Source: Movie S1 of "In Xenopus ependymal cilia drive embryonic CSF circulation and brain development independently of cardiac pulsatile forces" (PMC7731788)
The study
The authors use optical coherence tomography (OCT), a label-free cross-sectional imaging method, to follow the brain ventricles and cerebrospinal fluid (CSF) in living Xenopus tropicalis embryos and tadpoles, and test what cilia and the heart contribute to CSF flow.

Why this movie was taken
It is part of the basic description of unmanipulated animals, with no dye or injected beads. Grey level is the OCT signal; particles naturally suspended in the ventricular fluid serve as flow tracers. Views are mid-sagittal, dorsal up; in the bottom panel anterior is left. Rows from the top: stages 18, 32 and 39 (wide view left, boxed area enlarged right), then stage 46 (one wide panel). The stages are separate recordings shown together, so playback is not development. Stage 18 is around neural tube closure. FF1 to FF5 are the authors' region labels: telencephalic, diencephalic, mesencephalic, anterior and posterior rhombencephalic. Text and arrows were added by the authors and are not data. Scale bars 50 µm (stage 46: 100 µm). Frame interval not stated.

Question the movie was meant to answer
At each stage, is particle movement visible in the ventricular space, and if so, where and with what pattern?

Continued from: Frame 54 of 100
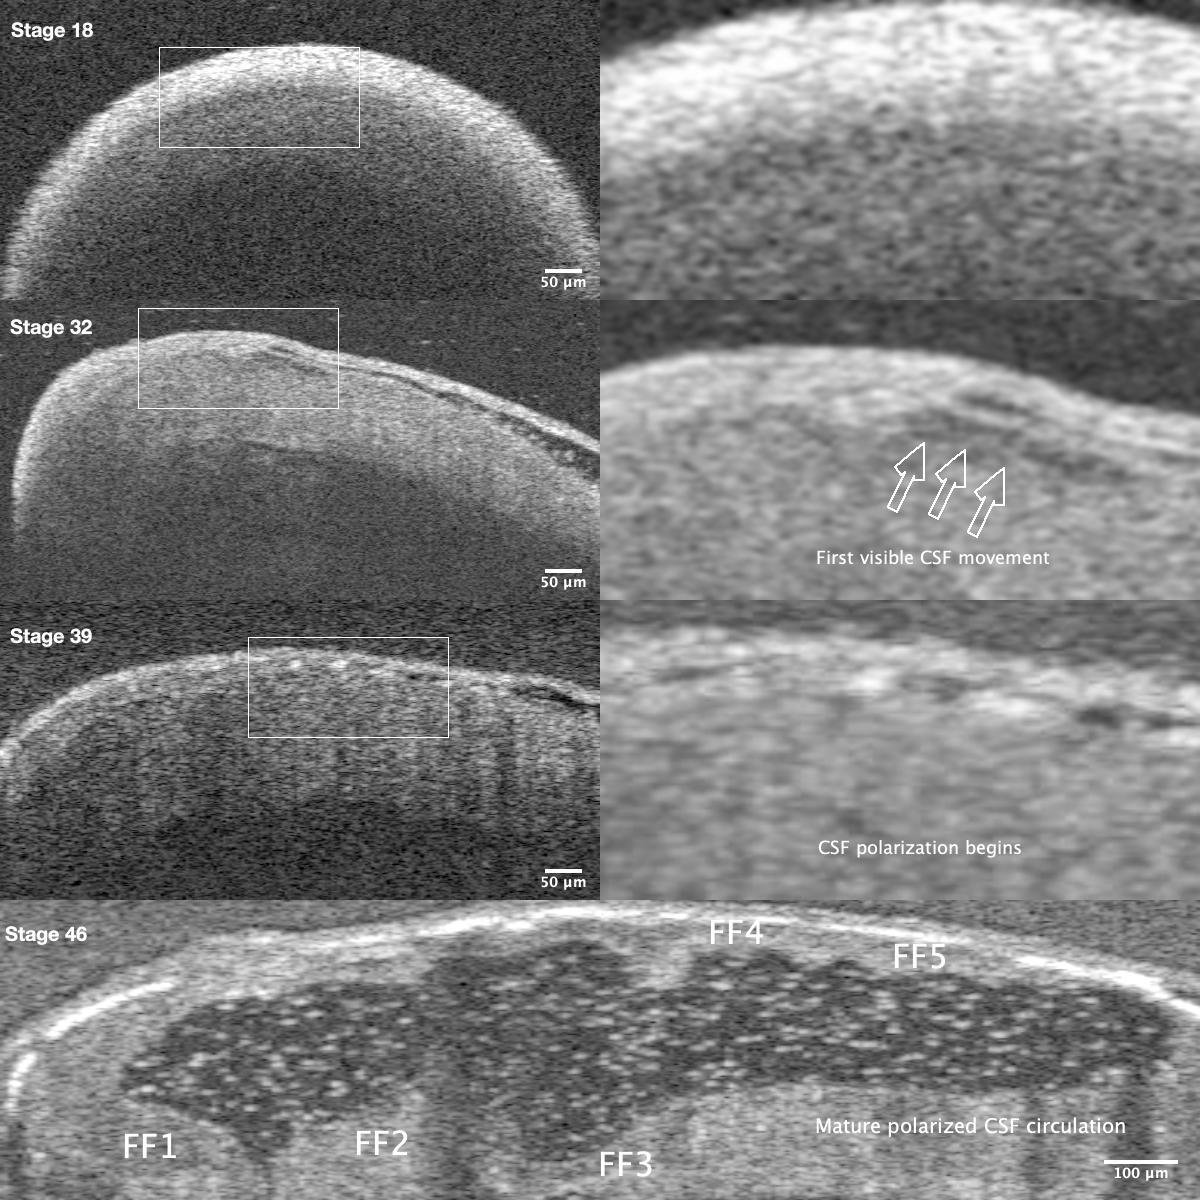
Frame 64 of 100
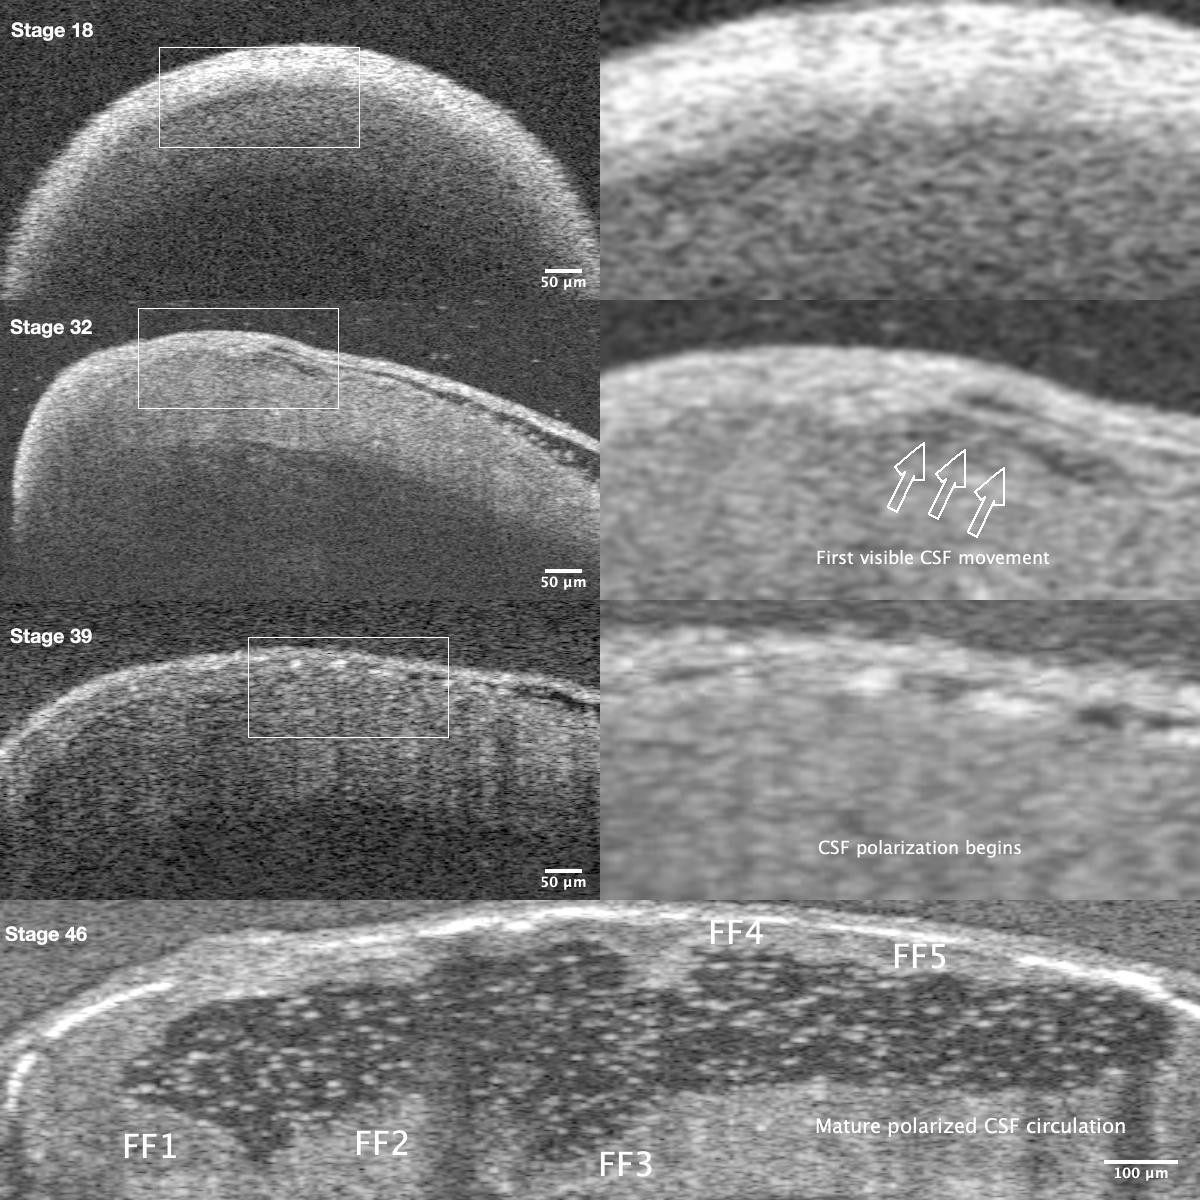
In the stage 46 tadpole the CSF now shows a clear chain of loops within a ventricle of constant shape. In the midbrain, fluid descends at the front of FF3, runs tailward along its deep floor at about 2 µm per frame and on to the hindbrain floor, while slower fluid beneath the roof moves headward toward the forebrain. In the hindbrain a much faster loop runs headward under the roof, turns down behind the pinch and returns over the floor. The stream behind the pinch divides, part going headward into the midbrain. The chambers are thus linked by opposed streams, headward above and tailward below, which would mix CSF between them. Roof, floor and pinch stay within about a micrometre, so wall pumping is not visible and cilia remain the likeliest drive.

In the stage 32 embryo the slit ends dark beside the first arrow and tailward of the arrows, with a paler stretch between, and no particle passes along it. The deep scatterer that vanished does not clearly return.

At stage 39 the slow headward drift beneath the roof continues. Stage 18 shows no resolvable fluid movement.

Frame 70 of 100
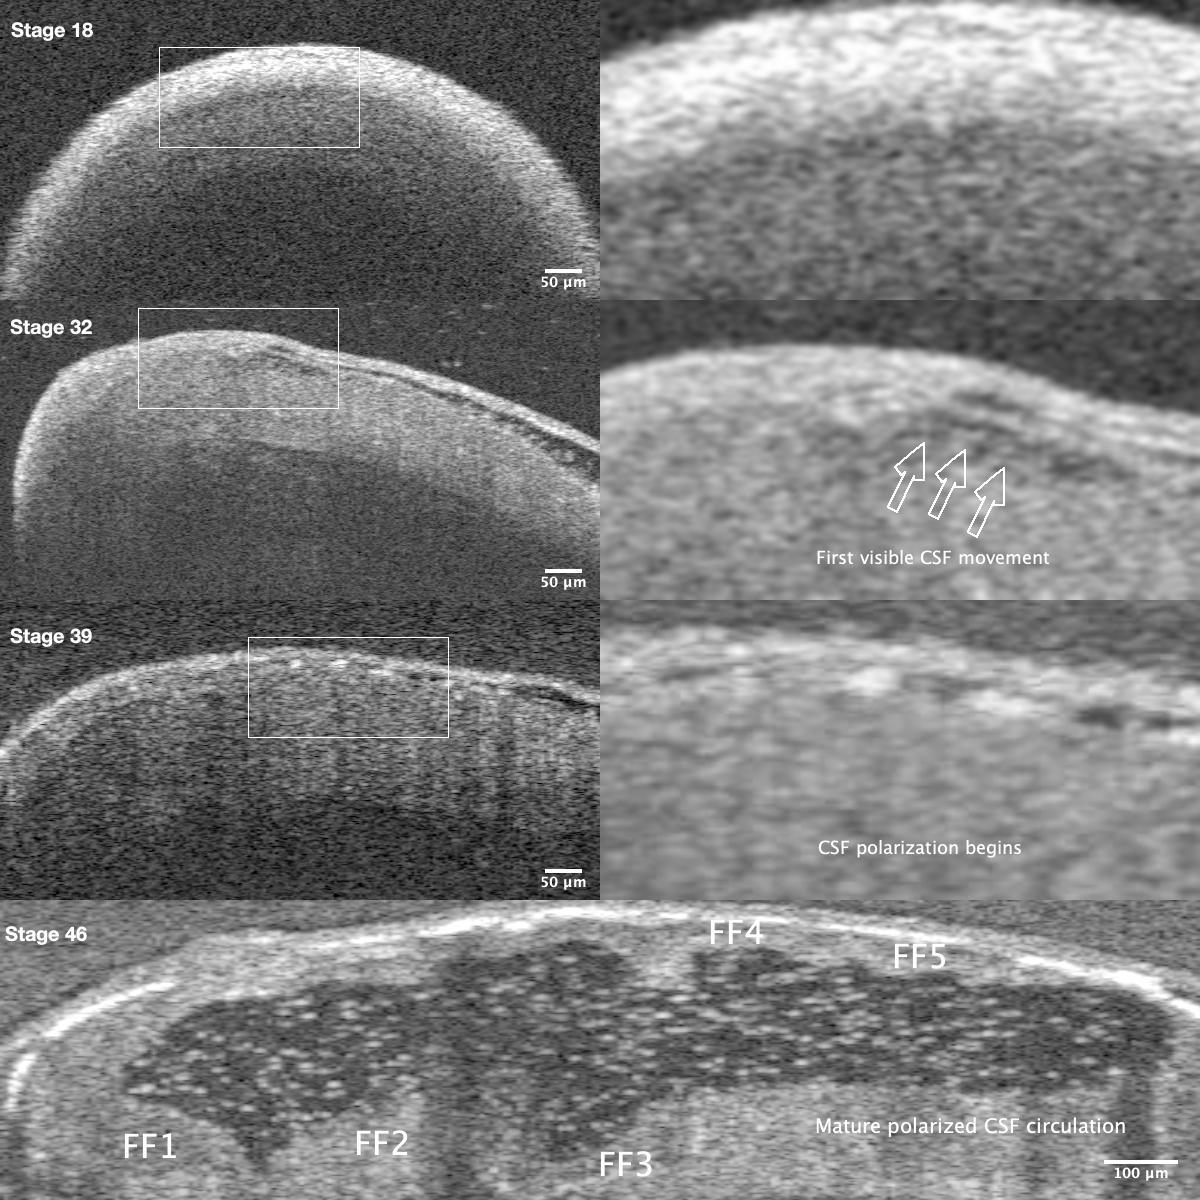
In the stage 32 embryo, the slit at the arrows changes only within its usual flicker: it remains dark tailward of the last arrow and uneven beside the others, while the skin contour keeps its position. No particle enters or travels along it. The broken look probably reflects speckle in a very narrow space or slight wall contact, and directed flow is still not shown.

The stage 46 CSF holds its circulation, about 11 µm per frame headward under the hindbrain roof and 8 µm tailward over the floor, with the roof, floor and dorsal pinch unmoved. Directions that stay fixed from frame to frame, without visible wall pumping, fit beating cilia; a small cardiac modulation could still be missed because the frame interval is unknown.

At stage 39, the dark spaces beneath the surface keep their shape, but the grey texture below the roof creeps headward and rises on its tailward side, so the moving contents probably lie in the grey zone rather than in the dark spaces. Stage 18 shows only speckle.

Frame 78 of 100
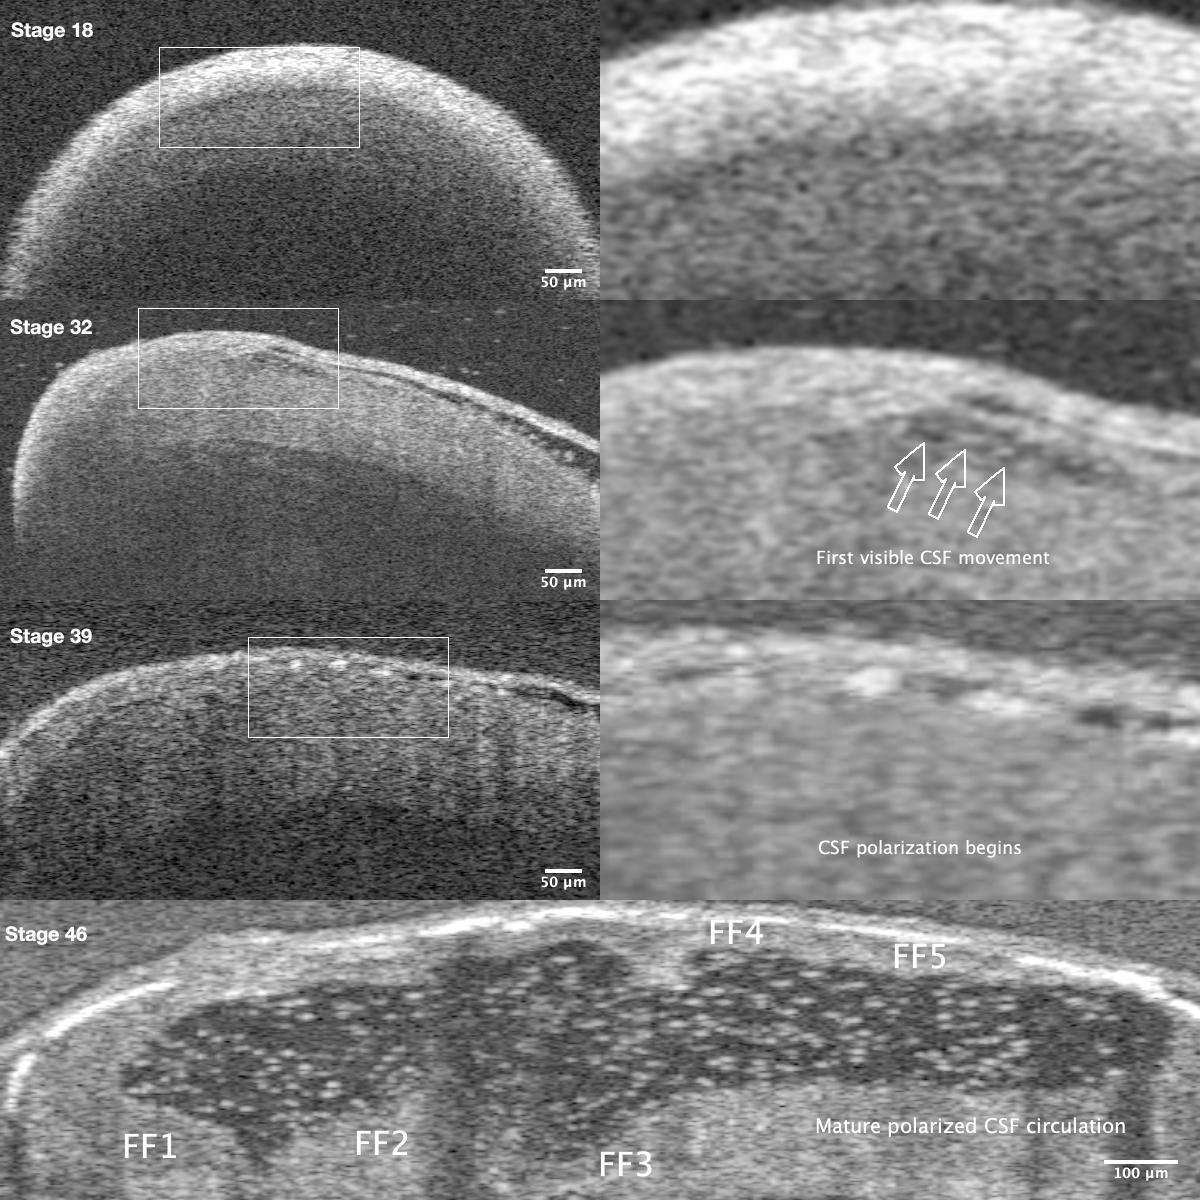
In the stage 32 embryo, the slit regains its dark look at the first arrow, while the stretch tailward of the arrows pales. The two ends change independently, and no particle travels between them, so local speckle or slight wall contact explains this better than CSF being carried along.

Outside this embryo, more particles are now visible in the medium, including some over the rounded head, and they move tailward along the contour of the skin. This fits continued delivery of particles by epidermal ciliary flow, though a bulk current in the medium could do the same.

The stage 46 CSF keeps the same loops, with the hindbrain roof stream at about 13 µm per frame headward, near the fastest of the recording so far, and the floor stream tailward at about 8. The walls do not move. At stage 39 texture beneath the roof continues headward, sinking at the headward side and rising at the tailward side. Stage 18 shows no resolvable fluid movement.

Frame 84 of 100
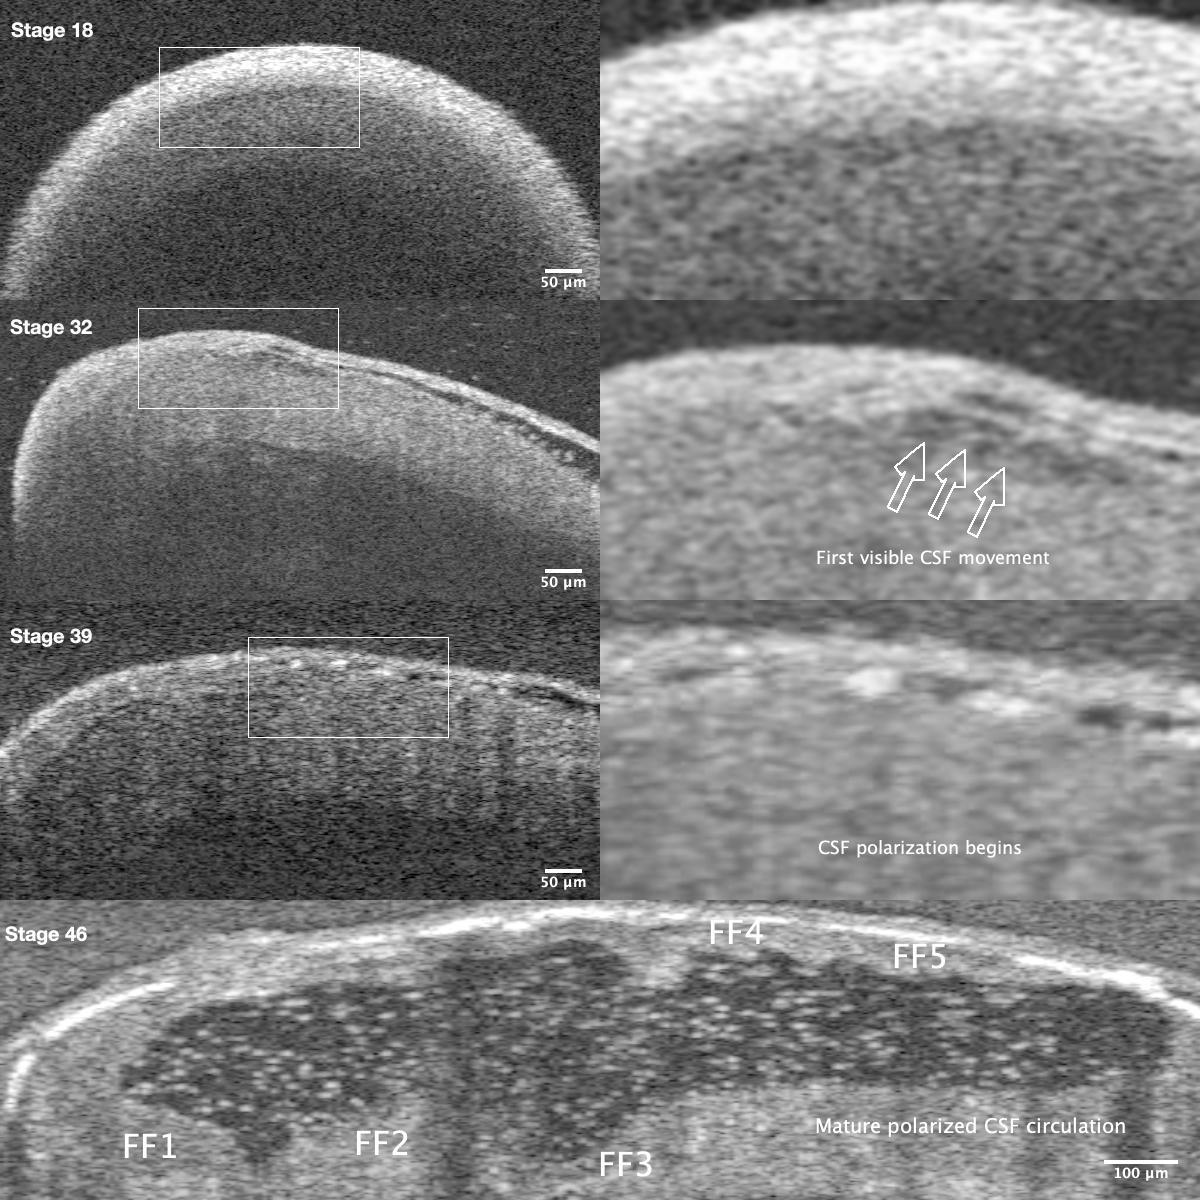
In the stage 32 embryo, the slit keeps its headward part open: the dark stretch at the first arrow, regained in the previous interval, persists while the stretch tailward of the arrows stays paler and variable. Unequal width could explain this, since a slightly wider space would stay resolvable where a narrower one is easily obscured by speckle or wall contact. No particle travels along the slit, so directed flow is still unshown.

Outside this embryo, the particles over the rounded head have largely passed on, and only a few faint ones remain above the back. Their supply is intermittent, but those in view still move tailward along the skin, as before.

The stage 46 CSF continues to stream headward under the hindbrain roof and tailward over its floor and the deep midbrain, within steady walls. At stage 39 the headward creep beneath the roof persists past fixed skin. Stage 18 shows no resolvable fluid movement.

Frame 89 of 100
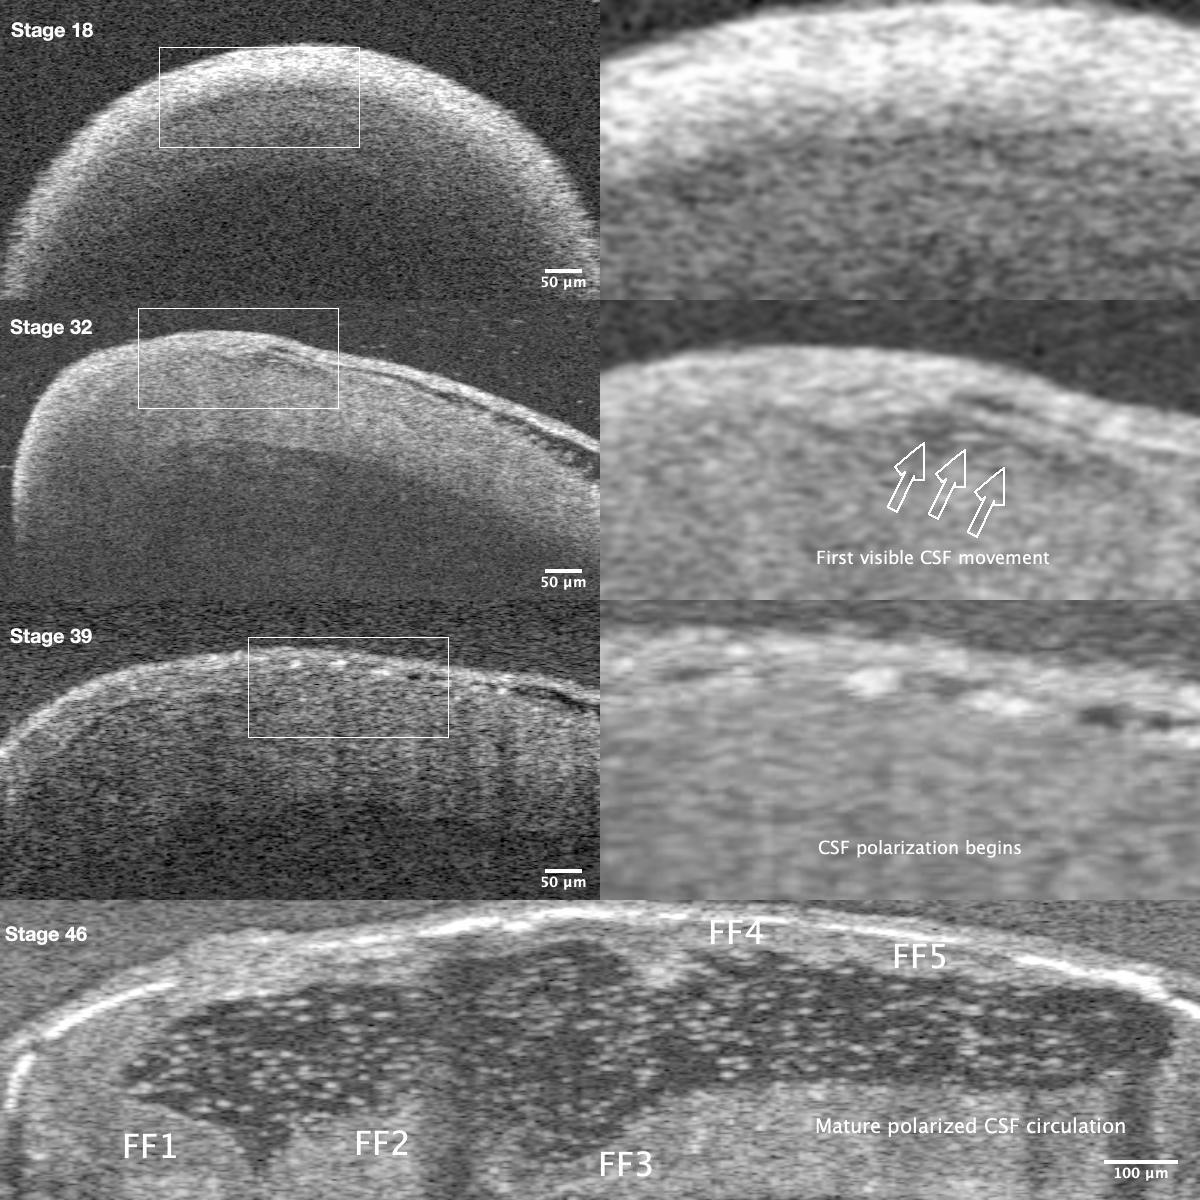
In the stage 32 embryo, the slit at the first arrow stays recognisably dark, though softer by the end, while the stretch tailward of the arrows pales. This again supports a slightly wider headward part beside a very narrow tailward one, where speckle or slight wall contact easily hides the space. The fading does not advance along the slit and no particle crosses it, so it is not evidence of CSF being carried tailward.

The stage 46 CSF keeps its circulation, about 11 µm per frame headward under the hindbrain roof and 7 µm tailward over the floor, with the back of FF2 rising and the FF1 floor moving headward. The roof, floor and dorsal pinch are unmoved. Sustained ciliary driving fits best, and any cardiac share is small enough not to reverse the flow. At stage 39 the dark spaces hold their shape while the texture beneath the roof drifts headward and the tailward side rises. Stage 18 shows only speckle.

